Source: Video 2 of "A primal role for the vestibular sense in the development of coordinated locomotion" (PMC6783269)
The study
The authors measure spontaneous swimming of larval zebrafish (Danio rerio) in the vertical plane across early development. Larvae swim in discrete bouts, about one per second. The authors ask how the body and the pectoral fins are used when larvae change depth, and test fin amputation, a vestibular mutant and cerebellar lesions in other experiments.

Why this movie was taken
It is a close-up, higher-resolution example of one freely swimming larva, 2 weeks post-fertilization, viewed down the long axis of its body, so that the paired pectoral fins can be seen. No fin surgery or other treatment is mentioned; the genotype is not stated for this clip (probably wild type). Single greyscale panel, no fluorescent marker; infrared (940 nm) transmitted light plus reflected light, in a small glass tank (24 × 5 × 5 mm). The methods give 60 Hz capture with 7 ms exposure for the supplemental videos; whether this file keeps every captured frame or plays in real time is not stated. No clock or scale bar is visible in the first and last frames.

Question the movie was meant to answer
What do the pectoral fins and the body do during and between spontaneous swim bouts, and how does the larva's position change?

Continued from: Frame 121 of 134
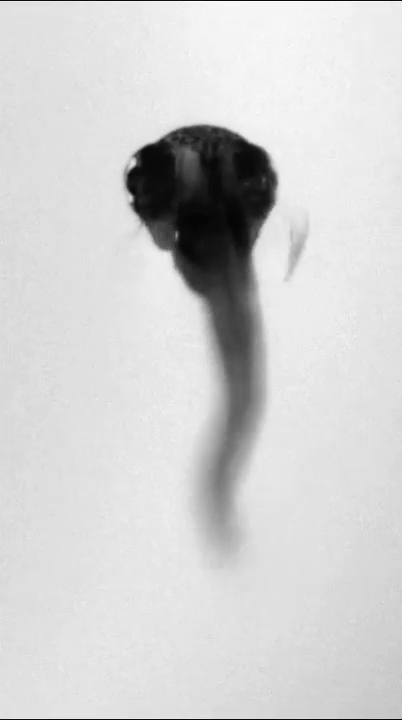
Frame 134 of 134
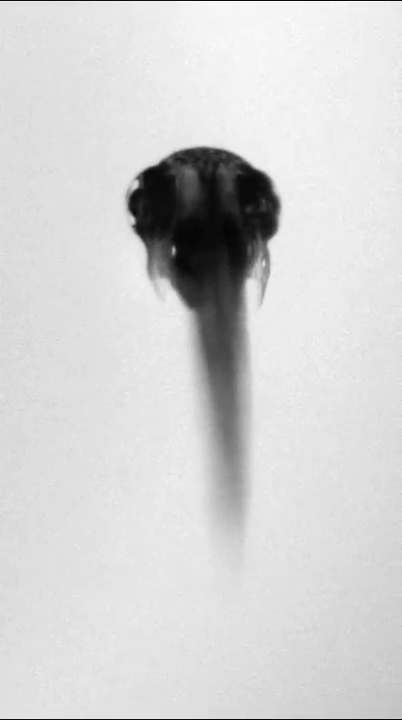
The larva ends its fifth bout and returns to a passive pause, completing the same cycle a fifth time. By frame 123 the caudal tail has swung across and nearly straightened, and both pectoral fins hang almost matched beside the trunk, so the inequality of frame 121 has gone. No later beat is visible, so rhythmic axial drive has probably ceased. The larva rises slightly, peaks at about frames 123 to 124, then sinks at an increasing rate through frame 134, as drag ends the coast and slight excess weight takes over.

The fins draw in slowly, and one blade again turns from a thin edge to a broader leaf, supporting passive recoil or low muscle tone. The head falls more than the belly while the visible tail end does not descend, which again favours nose-down rotation. The straightened trunk now trails less obliquely from the head than before this bout, so the slight turn or roll acquired in bout two has partly reversed.

Across the clip, fin opening recurs every 22 to 31 frames and precedes visible tail beating. Repeated climbing bouts thus offset sinking, but these views cannot separate fin lift from tail thrust during combined swimming.

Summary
A two-week-old zebrafish larva offsets sinking with brief bouts that combine pectoral fin strokes and tail beats. Its head sank in every pause, faster at first and then nearly steadily in the longer ones, as expected when drag balances slight excess weight. Fins began opening around frames 10, 41, 63, 89 and 116, each time before a visible tail bend. In all five bouts, sinking reversed while the tail still looked straight. Alternating axial contractions then bent the tail from side to side (frames 13–15, 42–45, 66–68, 92–94, 120–122), and the climb continued. As the beats faded, the larva coasted for a few frames, folded its fins gradually and sank again. The body probably pitched nose-up in bouts and nose-down in pauses, and bout two probably added a slight turn or roll that bout five partly reversed. The first interval brought no net gain, with the head lower in frame 41 than in frame 1, but by frame 134 it was higher than at the start. No clock is shown; at an unaltered 60 Hz, onsets would be about 0.4–0.5 s apart.

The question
The movie answers partly. Between bouts, both fins lie folded, the tail is nearly straight and the larva sinks (frames 30–38, 53–62, 104–115, 128–134). During bouts, the fins open first, roughly together, then sweep down, then the tail beats and the larva rises (frames 10–15, 41–45, 63–68, 89–95, 116–123). Position is clear in the vertical: repeated sink and climb, with a net rise and some sideways drift. Fin lift is best supported in frames 11–12, 64–65, 90–91 and 117–118. In bouts one, four and five the fastest rise came there, before visible tail bending, but a tail stroke between frames is not excluded. Travel along the line of sight is hidden here. The study's side-view clip shows a larva held about 24–28° nose-up that sinks almost straight down. At each bout onset it first moves up and slightly backward, then forward. Neither clip proves that fins are necessary for climbing. Separate work at two weeks found that removing them abolishes or greatly weakens the link between lift and upward body rotation (PMC12021414).

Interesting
1. The visible fin lead varies, from about one frame in bout two to about four in bout five. Fin and axial circuits may be recruited separately, with an adjustable delay. The lead is fairly certain, its variation less so, because sampling is coarse. High-speed video with paired fin and axial motor nerve recordings could test it.

2. Fins open and sweep nearly together at bout onset, but often become unequal during strong tail bends (frames 14, 66, 67, 93, 121), usually with the tail-side fin slanting farther down or back. Known slow swimming has the same coupling (PMC3281131). Bout two stayed largely matched. Drive may switch from synchronous lifting to tail-coupled alternation. I am fairly sure of the inequality, less sure of the switch. Filming from two angles at several hundred hertz, then silencing candidate hindbrain neurons, would test it.

3. The body outline lengthens in bouts and shortens by roughly a tenth in pauses, while head width stays constant. Head and belly, which stay in focus, separate and close in step. In the side-view clip, trunk pitch also rises by about 1–3° at bout onset and mostly drifts down in pauses. I am therefore fairly confident of a pitch cycle, although its angle here is unknown. The outline was longer at the end of the first pause than of later ones, so posture may also carry over between bouts. Simultaneous side-view filming, in wild type and vestibular mutants, would measure this directly.

